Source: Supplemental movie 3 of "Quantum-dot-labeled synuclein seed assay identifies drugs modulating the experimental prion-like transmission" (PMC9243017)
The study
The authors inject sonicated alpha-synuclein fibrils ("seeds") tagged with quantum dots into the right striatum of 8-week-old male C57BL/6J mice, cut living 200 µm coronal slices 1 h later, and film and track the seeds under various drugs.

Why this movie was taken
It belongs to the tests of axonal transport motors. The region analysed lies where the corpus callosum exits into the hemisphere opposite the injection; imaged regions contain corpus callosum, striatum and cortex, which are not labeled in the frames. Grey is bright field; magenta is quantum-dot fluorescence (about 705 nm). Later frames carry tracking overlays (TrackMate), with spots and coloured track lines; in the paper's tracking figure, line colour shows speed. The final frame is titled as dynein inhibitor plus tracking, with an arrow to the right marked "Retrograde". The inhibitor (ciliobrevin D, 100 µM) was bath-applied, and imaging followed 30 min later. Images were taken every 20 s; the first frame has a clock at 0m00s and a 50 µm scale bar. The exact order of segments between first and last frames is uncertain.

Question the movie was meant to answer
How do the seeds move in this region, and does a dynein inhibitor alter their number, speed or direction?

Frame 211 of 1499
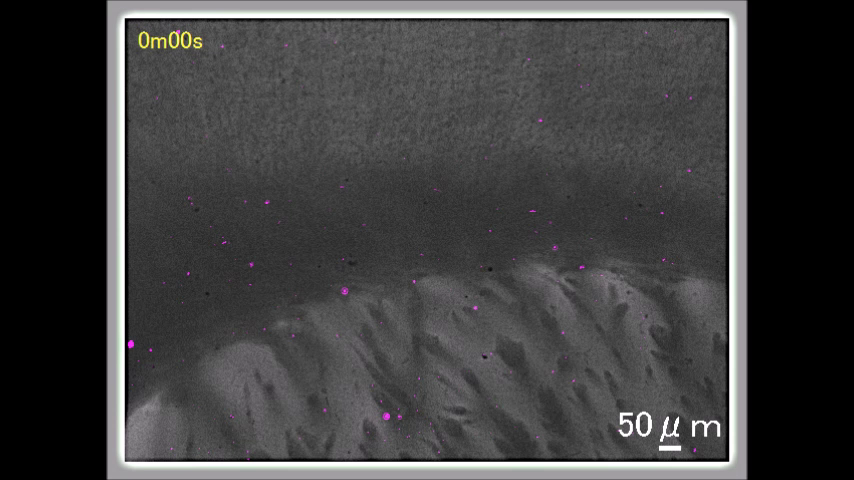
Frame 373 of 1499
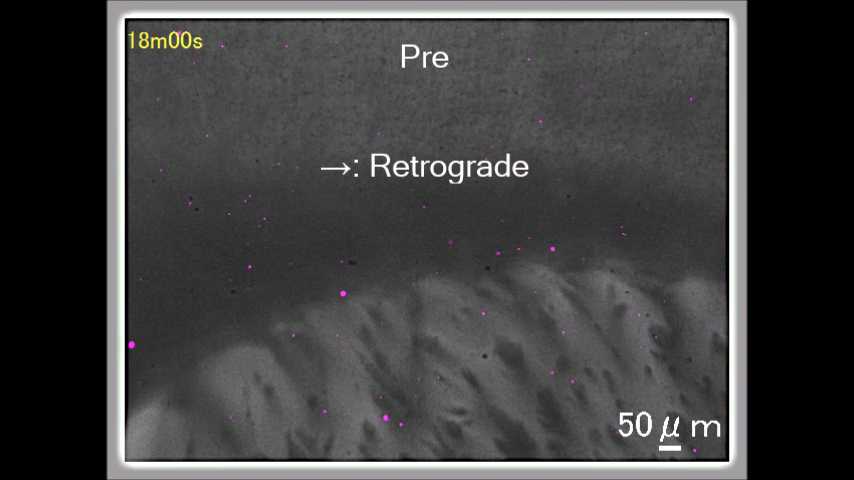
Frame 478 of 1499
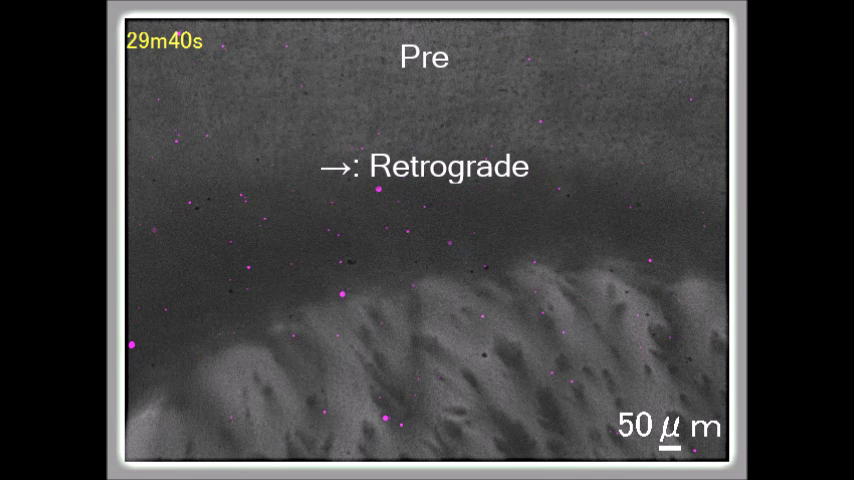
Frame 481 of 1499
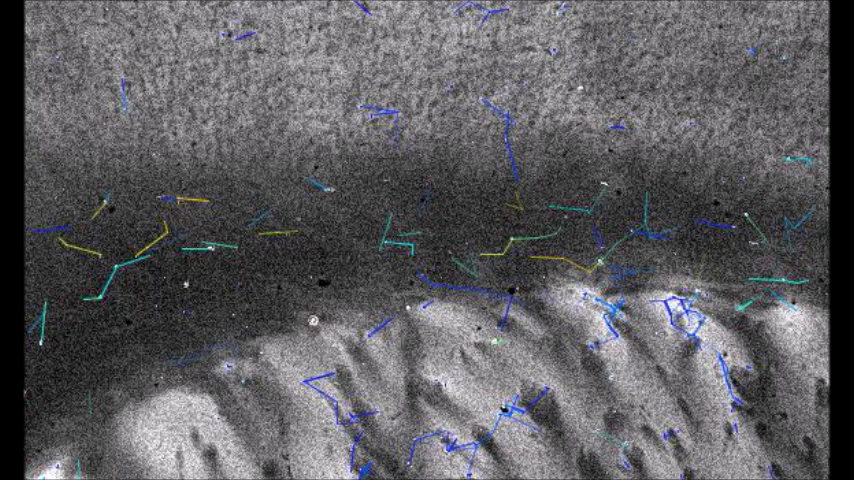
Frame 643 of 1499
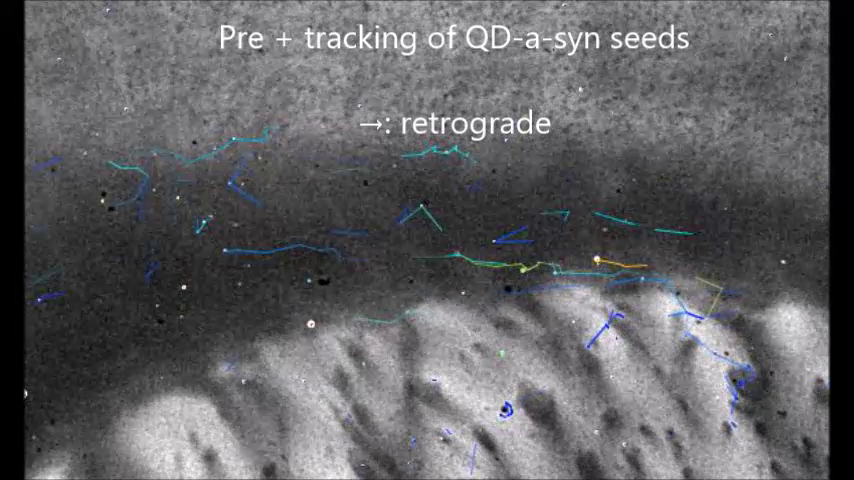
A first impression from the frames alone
Fast runs vanish completely under the inhibitor instead of slowing, so a carrier that was switched off must be considered beside dynein. Seen: baseline seeds run along the tract at about 1-5 µm/s, almost all one way, while under drug no such run occurs in 29m40s (notes: 110 retrograde steps against none, and dimming alone would have left 69). The runs disappear; they are not seen to become slower or shorter. Known: quantum-dot BDNF carried by dynein moves at about 1.5 µm/s in cultured axons [PMC9008462], below the roughly 3 µm/s median here. Inference: complete dynein block fits, but so does a one-way fluid stream, between fibres or in the bath over a furrow in the slice surface, that differed or stopped after drug was added. Some late baseline paths bend down with the tract at its lateral end, which favours guidance by tissue over uniform bath flow.

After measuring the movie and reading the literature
Unlabelled debris drifts with the synuclein seeds
In one brain slice before the drug, all 13 tracked runs of dark, unlabelled bodies about 5 micrometres wide went along the tract in the same direction as the labelled alpha-synuclein seeds, and neither kind of run was tracked in the later dynein-inhibitor recording, so moving fluid may carry much of what was read as axonal transport in this slice.

The tests that would settle this were not possible from the movies: particle depth, inert beads, a vehicle slice with equal handling, and the washout recording. What follows concerns one slice.

The first reader said that fast seed runs vanish under the dynein inhibitor and that a switched-off carrier must be considered. The disappearance is there: 46 rightward and 2 leftward straight runs in baseline, none under drug even at a lower threshold, against 2-4 in shuffled baseline. The claimed 3 um/s is not: I measure 1.3-1.9 um/s, with a linking limit near 4.3. Whether some seeds became much slower was not tested.

The new evidence lies in the bright-field layer, which the authors used to check focus. Dark bodies about 5 um wide, with essentially no quantum-dot signal, travel along the tract: 13 of 13 tracks rightward, perhaps 11 separate bodies, up to 600 um. Shuffling gives none in 19 of 20 trials and one in the other. One passes beside seeds in frames 397-415. Under drug none is tracked, while 153 of 183 pasted positions would have been detected. Near each other, seeds and the faster dark bodies differ by a median of 12 degrees, with speed ratio 0.90.

A 5 um body does not fit a callosal axon (established knowledge). I infer that fluid along the tract carries the debris and probably most fast seeds, about 0.7 likely. What drives it and why it stops are unknown; focus, brightness, medium and elapsed time all changed.

Several measurements go the other way. Over all steps seeds are faster than dark bodies (1.47 against 1.06 um/s). Two dark bodies creep at 0.2 um/s. One bright spot under drug links into a 125 um rightward track. The dynasore baseline has 29 seed runs and no tracked debris, with sensitivity untested. Moving debris was seen in only one of three other movies, a single tumbling body in the riluzole baseline. Seed runs fell after both other drugs (29 to 5; 120 to 13) but did not vanish.

The paper reports a partial mean fall, with the opposite direction spared, in 4-6 mice; a stopped stream in one slice does not explain that selectivity. Its QD-only, monomer and microtubule controls show that little of those cargoes reached the field, not how arriving particles move. The nearest opened paper beside it tracks QD-BDNF in cultured axons at about 1.5 um/s, so speed alone cannot exclude dynein. The moving unlabelled debris is what I did not find in print.

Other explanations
1. Dynein block of axonal seeds. For: ciliobrevin D was applied; the paper reports a direction-selective effect in 4-6 mice; speeds are within reach of dynein; seeds outpace debris over all steps. Against: does not explain why unlabelled 5 um bodies move and stop. As main cause of the fast runs 0.2, which includes rival 2; as a minor part not excluded.
2. Two carriers: debris in medium, seeds in axons, both absent under drug. For: depth unknown; dynasore baseline has seed runs without tracked debris. Against: same path and direction.
3. Detection loss from dimmer seeds or a different focal plane. For: brightness and focus changed, spots per frame fell; seed runs were not injected into drug frames. Against: 0 runs at threshold 8, 38.1 spots per frame still seen, dark contrast recovered. 0.08; a plane that misses the stream cannot be excluded.
4. Stage or tissue drift. Against: about 1 px while particles pass stationary spots. Under 0.01.
5. Pumped bath flow. Against: no perfusion is described, slices are half submerged in a well dish. 0.02.

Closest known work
Nearest: PMC9243017 (source, opened), same recordings, attributes movement to dynein and kinesin; left as new is the unlabelled debris moving with the seeds in one slice. PMC9008462 (opened): QD-BDNF in cultured DRG axons, active phases 1.53-1.54 um/s, net about 1.0 um/s, so speed alone cannot exclude dynein; cultures with a streptavidin-QD control, no debris. PMC4793083 (opened): QDs in acute slices, notes unbound QDs diffusing in extracellular space that cannot be washed out; no directed stream. Abstract openings only: PMC4789229, fibril transport along axons in microfluidic neurons, supports axonal transport in principle; PMC6242982, CSF particle tracking in live perivascular spaces; PMC4491617, ciliobrevins and dynein, including cilia. Nothing closer in checks.

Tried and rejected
First dark-body script failed (NaN). Automatic dark tracks in the riluzole baseline (6) were rejected as contaminated by dense magenta, and they point both ways; only the body in a check is kept, by eye. Movie 1 not used. Neighbouring seeds have more alike speeds (1.35-fold against 1.69-fold) but only 18 near pairs. The bright track under drug is reported as evidence against, not explained. A registration jump in the riluzole drug series at one sampled frame was not resolved. The two slow dark tracks are kept in the 13; 11 remain without them.

